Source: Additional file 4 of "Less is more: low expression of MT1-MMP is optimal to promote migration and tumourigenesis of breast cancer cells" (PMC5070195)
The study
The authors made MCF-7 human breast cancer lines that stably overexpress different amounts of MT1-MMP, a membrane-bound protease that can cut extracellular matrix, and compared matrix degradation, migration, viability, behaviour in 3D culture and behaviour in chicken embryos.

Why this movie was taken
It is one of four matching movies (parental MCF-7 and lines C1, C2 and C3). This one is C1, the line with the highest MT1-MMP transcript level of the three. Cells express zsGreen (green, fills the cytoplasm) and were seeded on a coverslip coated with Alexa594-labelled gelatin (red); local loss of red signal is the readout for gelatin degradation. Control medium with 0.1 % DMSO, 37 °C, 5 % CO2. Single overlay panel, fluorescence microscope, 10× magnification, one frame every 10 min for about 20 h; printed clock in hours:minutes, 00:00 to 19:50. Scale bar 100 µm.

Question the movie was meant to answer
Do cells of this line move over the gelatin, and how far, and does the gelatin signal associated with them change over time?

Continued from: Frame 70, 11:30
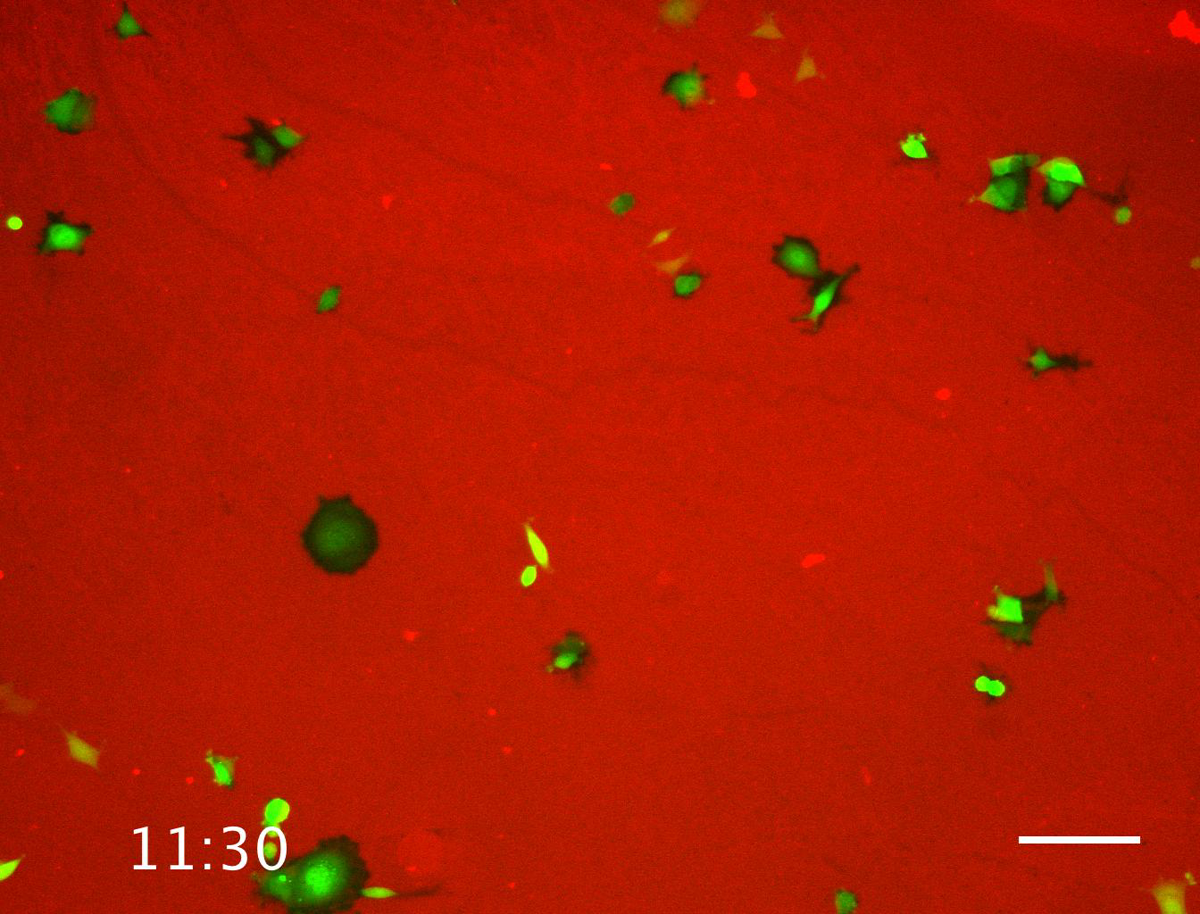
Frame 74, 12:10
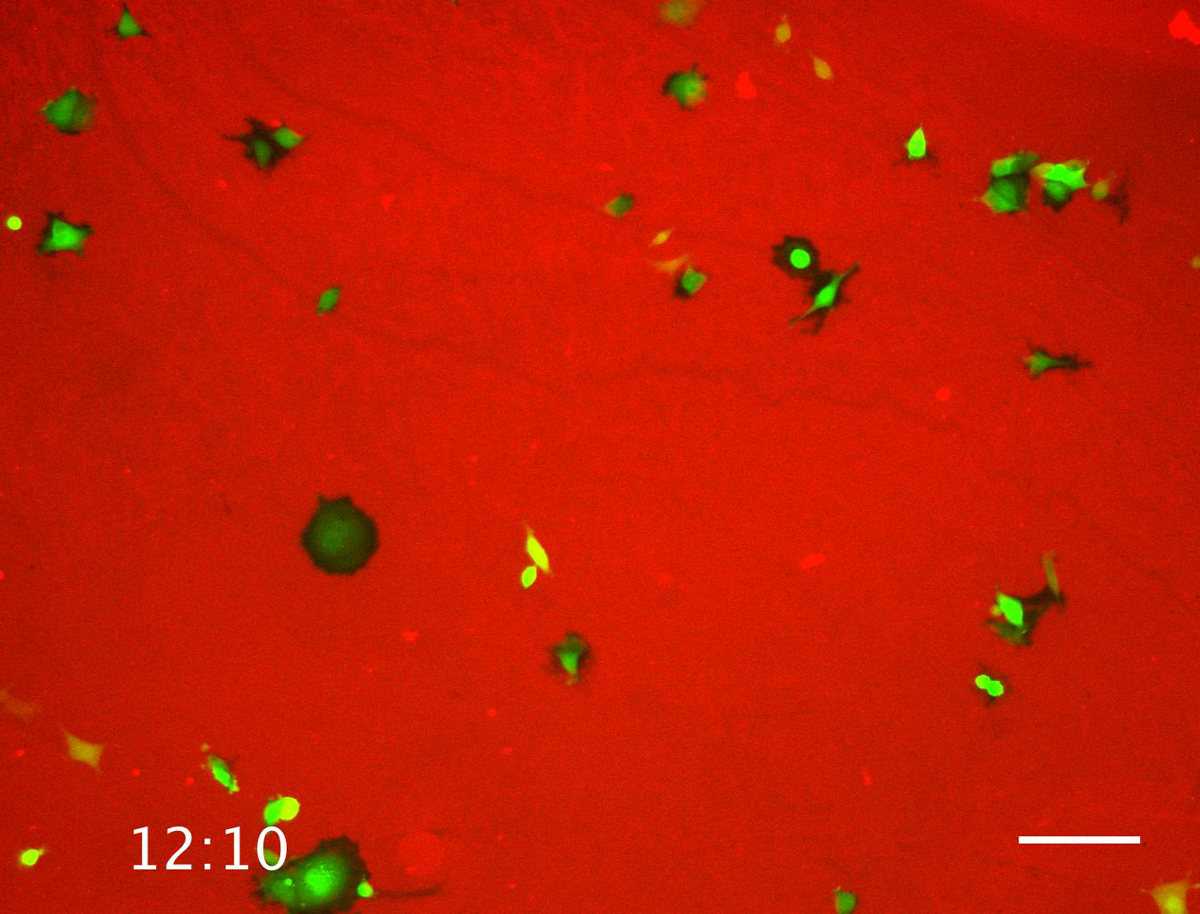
The larger cell of the central degrading pair gives up its flat shape and uncovers the full footprint of its degradation. It contracts by 11:40 and is a compact sphere about 17 µm across from 11:50 on, in the middle of a scalloped dark area about 40 µm wide. The rounding is fast and centred, probably mitotic entry as adhesions disassemble, although no division is seen yet and detachment would look similar. The footprint's sharp edge matches former cell contact, as expected of a membrane-anchored protease.

Other cells shift off gelatin they have cleared. The dim far-right cell moves about 25 µm toward its neighbour, leaving its branched streak behind. The elongated cell rounds and steps up to the lower-edge pair, and an unbroken dark streak of about 55 to 60 µm now marks the way it came. That makes it the one clear case here of directional migration with a degradation trail.

Above that pair, the loose round cell slips to the side of the cell it rests on, so two bodies show without any division. Two dim cells near the top shift about 12 µm without visible gelatin loss.

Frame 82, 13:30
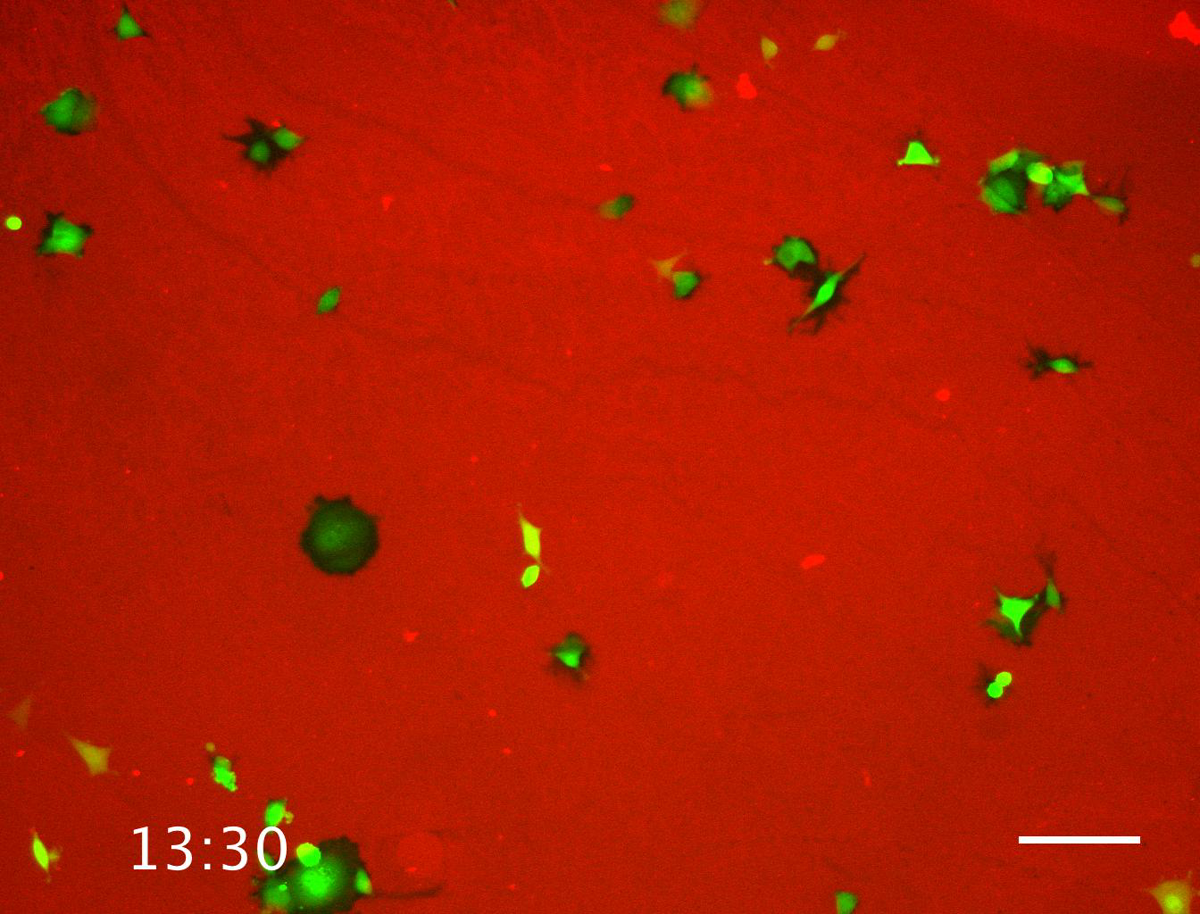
The larger cell of the central degrading pair has divided, confirming its rounding as mitotic. Still a sphere at 12:20, it is two bodies at 12:30 that flatten together by 13:00 and re-spread across most of the dark footprint by 13:30. The footprint grows little, so the daughters inherit matrix already cleared, probably adhering to whatever gelatin remains or to the coverslip.

Other cells also reuse cleared sites. The right-hand cell near the crease draws its body about 20 µm to the opposite end, mostly between 13:00 and 13:20, exposing branched loss, and the far-right dim cell stretches back over its streak. Probably contraction toward opposing adhesions drives both. The trail-leaving cell moves onto the lower-edge pair's cleared area by 12:50 and joins it, its streak intact behind it.

The paired bodies below the lower-right degrader stay round, whereas the central daughters flattened within half an hour, so the 05:30 sisters may be poorly attached or unhealthy. The loose cell above the lower-edge pair leaves its partner, and a round body appears on that pair, probably the same cell. The disc grows slightly and starts a new small point at its margin.

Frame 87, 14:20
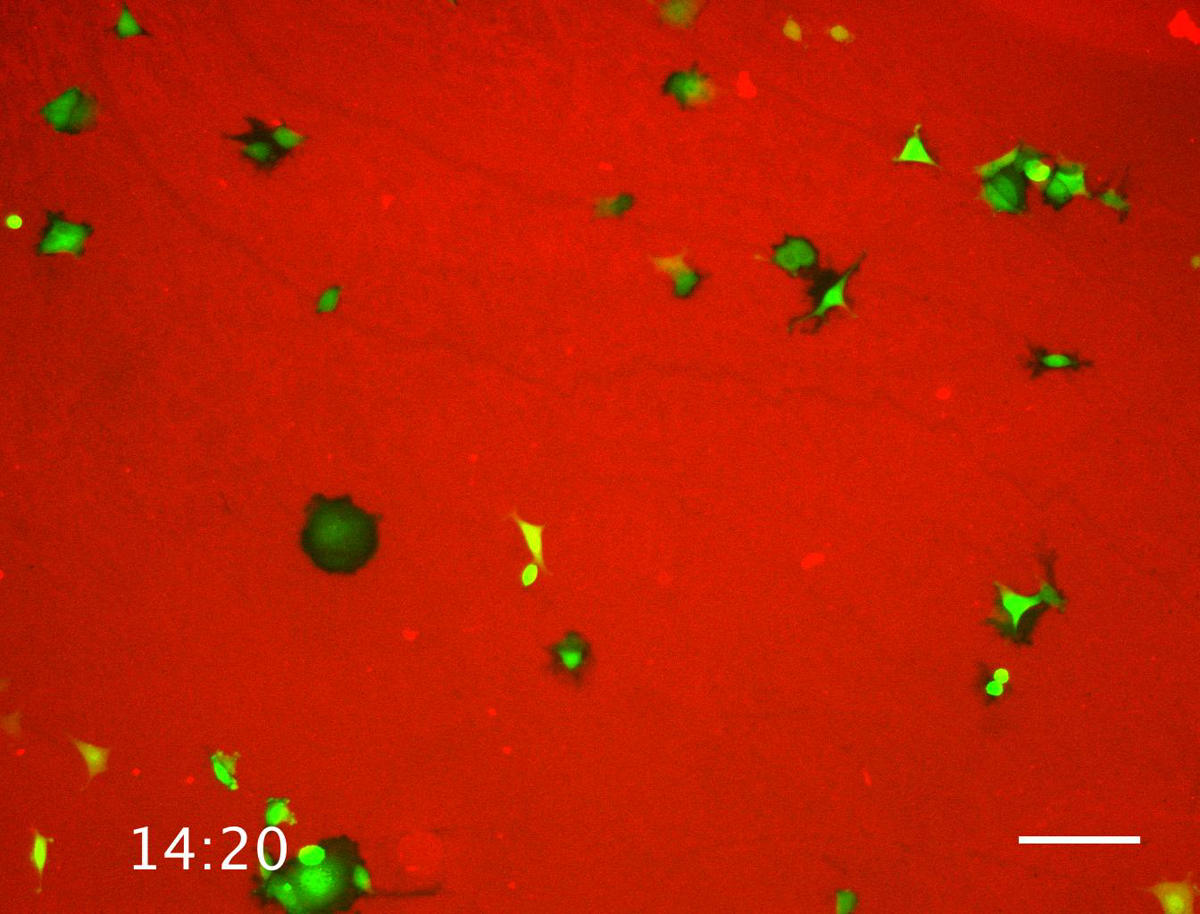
The adherent cells mostly rearrange processes over gelatin they have already cleared, with only small gains. The smaller cell of the central pair changes from spindle to multi-pointed: by 14:00 its body moves several micrometres away from its neighbour, exposing dark matrix between them. It then keeps one process along the old curved streak while a new tip reaches intact coating, probably as actin protrusion and adhesion turnover shift its traction. The new tip shows no clear loss yet.

The disc, slow since about 06:00, resumes growth: its area rises about 4 % as the new point at its margin darkens, so it had not reached a fixed limit.

Beside the lower-right degrader, the dim cell stretches along its dark extension, then retracts toward its neighbour by 14:10, leaving the extension behind. The bright triangular cell near the upper-right group sends its point back along a dark spike.

Two dim cells near the top move closer, then partly separate, with shifts of about 10 to 25 µm and no visible gelatin loss, again showing motility without it. The paired bodies below the lower-right degrader remain round.

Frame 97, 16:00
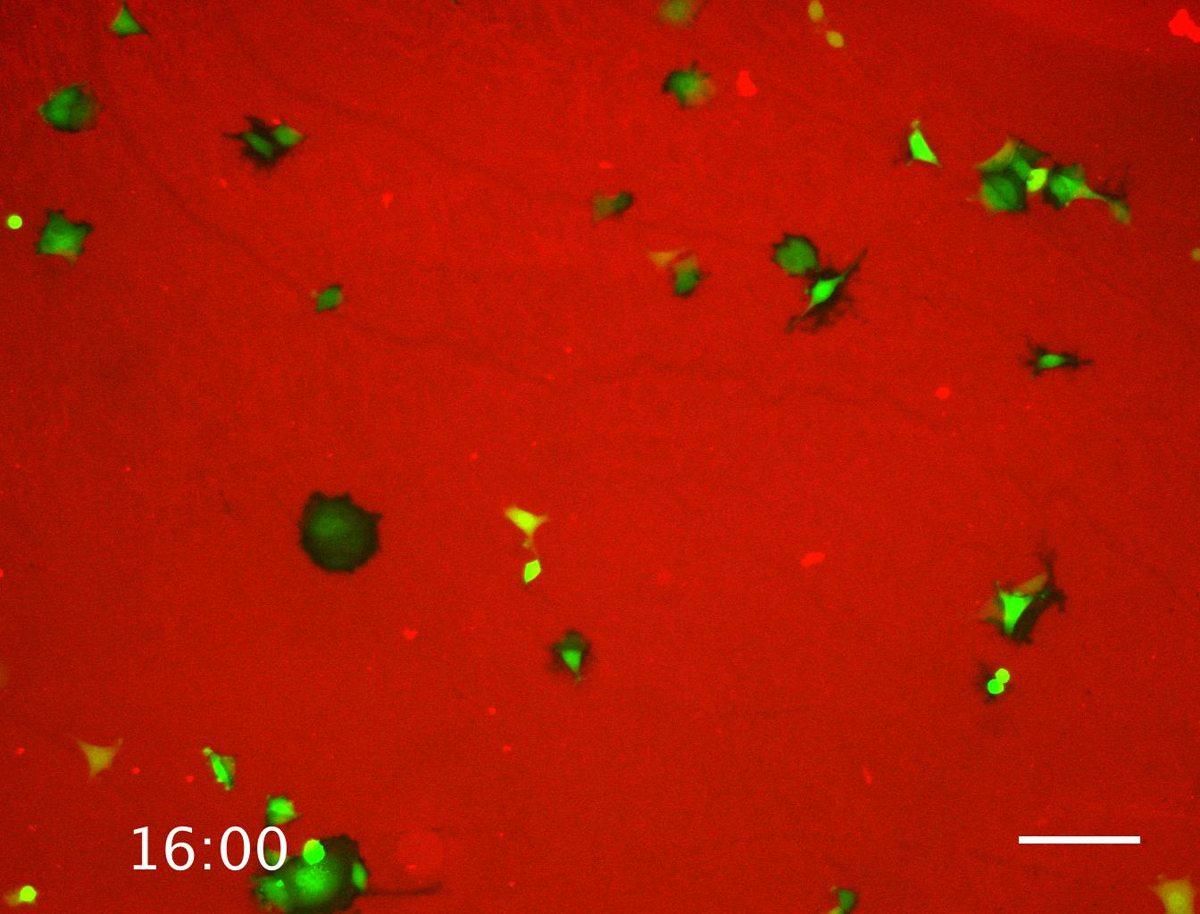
The smaller cell of the central pair turns a recent probe into new gelatin loss. The side where its new tip reached intact coating at 14:20 becomes a jagged dark fringe, and when the cell returns to a spindle by 16:00 a wider cleared flank lies exposed. The footprint therefore grows by roughly 10 to 15 µm on that side, which again supports protrusions carrying membrane-bound MT1-MMP onto fresh matrix, with cytoplasm first masking the loss. The disc also keeps widening slowly, by about 5 % in area.

Elsewhere, cells uncover older sites. The dim cell beside the lower-right degrader slides toward its neighbour, leaving a dark band, and the triangular upper-right cell pulls in a corner, exposing a small patch. In the group at the far right, a cell draws out a long process across cleared gelatin toward the dim one.

Three brighter or dim cells without footprints shift about 15 to 35 µm and leave the coating intact; one of them, at the lower left, also rounds up. Motility therefore does not require visible degradation. The paired round bodies hardly change.

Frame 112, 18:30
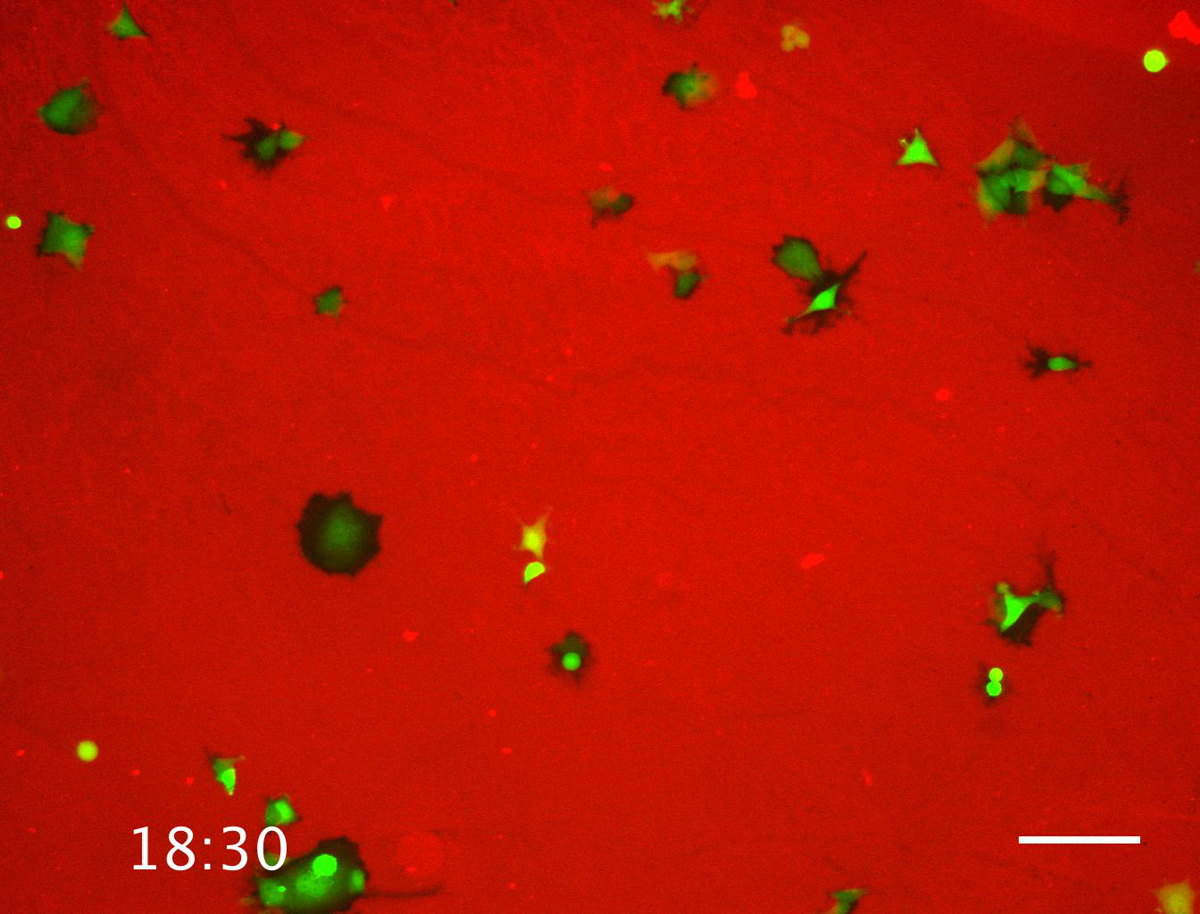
The degrading cells now mostly occupy and share gelatin they have already cleared, while footprints still creep outward. In the upper-right group, the bright round cell held between two degraders elongates by 16:50, then flattens until its zsGreen dims into the sheet by 18:30. It probably adhered through its neighbours or remaining matrix, and the area cleared by this crowded group rises by about a tenth. The disc widens toward 70 µm as its zsGreen draws inward. Beside the lower-right degrader, the dim cell crosses back into its dark extension by 16:50 and stays there, so the earlier slide was another reversal.

Two spread cells round up between 18:00 and 18:30. One leaves its dark patch exposed, while the dim triangular cell at the lower left leaves intact coating. Either could be entering mitosis or detaching; neither has divided yet. Near the top, one of two touching dim cells becomes two smaller bodies at 18:20, probably a division, making a cluster of three.

A bright cell below the centre crawls about 15 µm to touch its companion, also without gelatin loss. The paired round bodies remain unspread.

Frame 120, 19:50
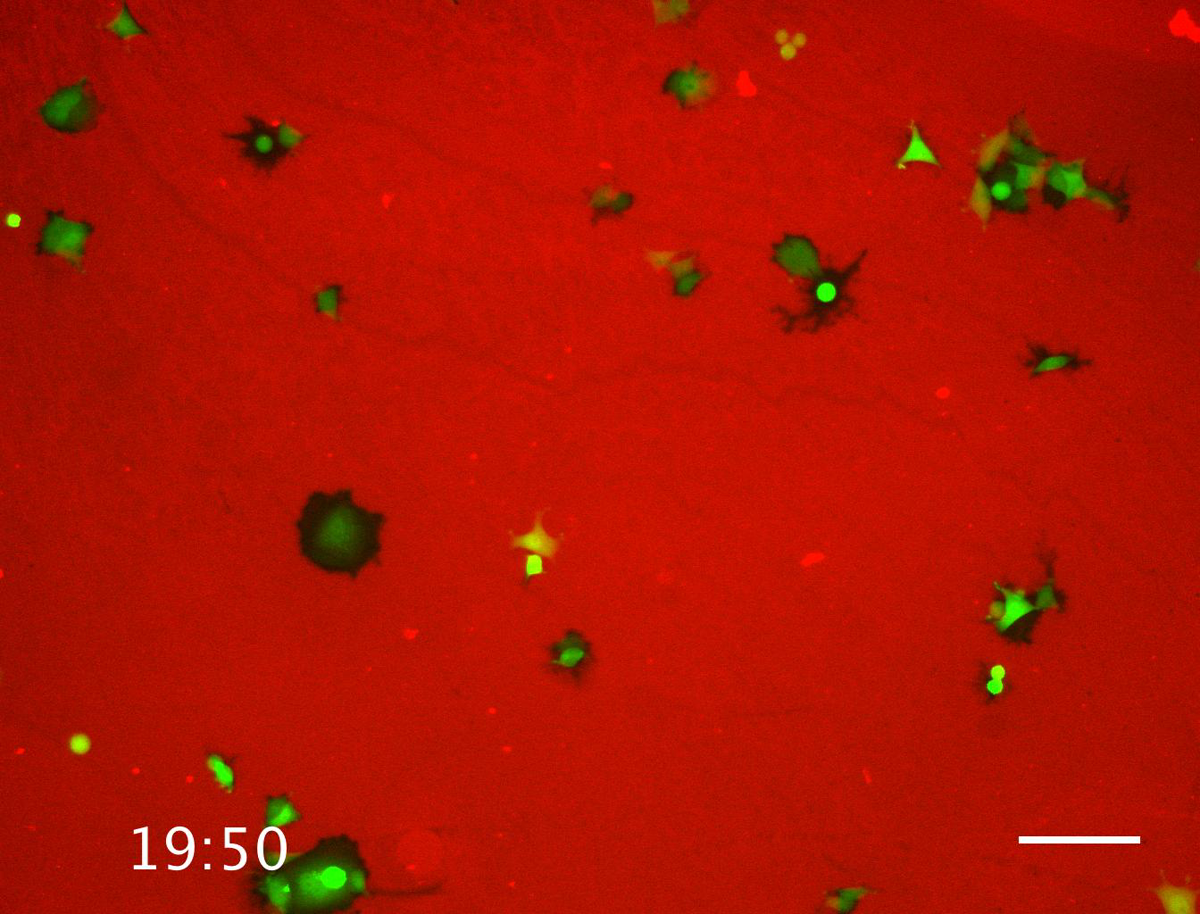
Three established degraders let go of their gelatin and round up, and another divides. The smaller cell of the central pair first sends a long tip toward its curved streak, then becomes a sphere by 19:30, leaving a branched dark footprint. A cell in the upper-right group and one of the two sharing the footprint beside the gelatin aggregate are also round by 19:20, probably entering mitosis, although none of these divides before recording ends.

The degrader that had rounded by 18:30 becomes two equal bodies at 18:50, the outer one off the patch. They draw together from 19:00 and re-spread on the cleared gelatin, so its rounding was mitotic and even a daughter placed outside returns. The lower-left cell stays round. Near the top, the three dim bodies stack into one bright outline and reappear as three at 19:50, a tumbling cluster rather than a multipolar division.

The disc ends about 70 µm wide. Over 20 hours, gelatin loss stays contact-dependent and never stops growing, though it slows after the first hours. Most cells make short, reversible moves; only one leaves a long track, toward its neighbours at the lower edge.

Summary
These adherent MCF-7 C1 cells remove gelatin where they touch it, then probe and divide mostly on the cleared sites. This contact-limited pattern fits membrane-bound MT1-MMP, although pulling or uptake of the coat could contribute. New loss appears by 00:30, and roughly two thirds of the final cleared area is present by 06:50; growth then slows but never stops. An isolated star-shaped footprint fills in to a scalloped disc about 60 µm across by 04:20, pauses, and widens again to about 70 µm by the end. One cell of the central pair uncovers a curved streak at 08:20 and widens its footprint by 10 to 15 µm by 16:00. Its larger neighbour rounds at 11:40 to 11:50, divides at 12:30, and its daughters re-spread over the old footprint by 13:30. Other divisions occur on cleared gelatin (05:30, 10:20, 10:40, 18:50) and on intact gelatin (02:00, 03:10). Loosely attached round cells drift about 50 to 150 µm per 10 minutes without trails.

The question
Gelatin loss is clear. About four fifths of the cells have it under or beside them at 19:50, and it persists when bodies move away, so it is not just masking by zsGreen.

Attached cells move little. About 30 followed for 10 hours or more end a median of 11 µm from where they began, mostly after reversible shifts of 5 to 35 µm. One exception crawls about 60 to 70 µm to the lower-edge pair, mostly between 02:30 and 07:10, and leaves a continuous dark streak of about 60 µm. Larger jumps look like passive drift.

The matching movies help. The parental and C3 cells show no comparable loss in 20 hours, and C2 shows it under fewer cells (about 10 of 23 at the end). The loss therefore goes with this line and not with MCF-7 cells in general, which supports MT1-MMP. With one field per line and no inhibitor here, cause is not proved. Parental cells move more: over 5 hours the median displacement is about 14 µm, against about 5 to 6 µm for C1, so strong degradation does not go with longer travel on this coat.

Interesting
1. Some spread, motile cells leave gelatin visibly intact while others clear it (06:50, 12:10). Surface MT1-MMP or its activation may vary within the line. The contrast is clear, the cause a guess. Surface staining of the same cells after imaging, or sorting by surface level, would test this.

2. Cells stay on, return to and divide over cleared patches, and move less than parental cells. Loss of the gelatin they would pull on, adhesion to residual or new matrix, or a clonal difference may hold them. The confinement is fairly sure, the mechanism unknown. Pre-cleared micropatterns, fibronectin staining and replicate tracking with and without an MMP inhibitor would separate these.

3. Branched dark streaks appear after processes withdraw (08:20, 12:10, 19:50), and one trail follows a moving cell (03:10 to 12:50), so cells probably remove gelatin under cytoplasm that hides it. I am moderately sure, since traction could also strip the coat. TIRF imaging of tagged MT1-MMP, a catalytically inactive mutant, and crosslinked gelatin would help.

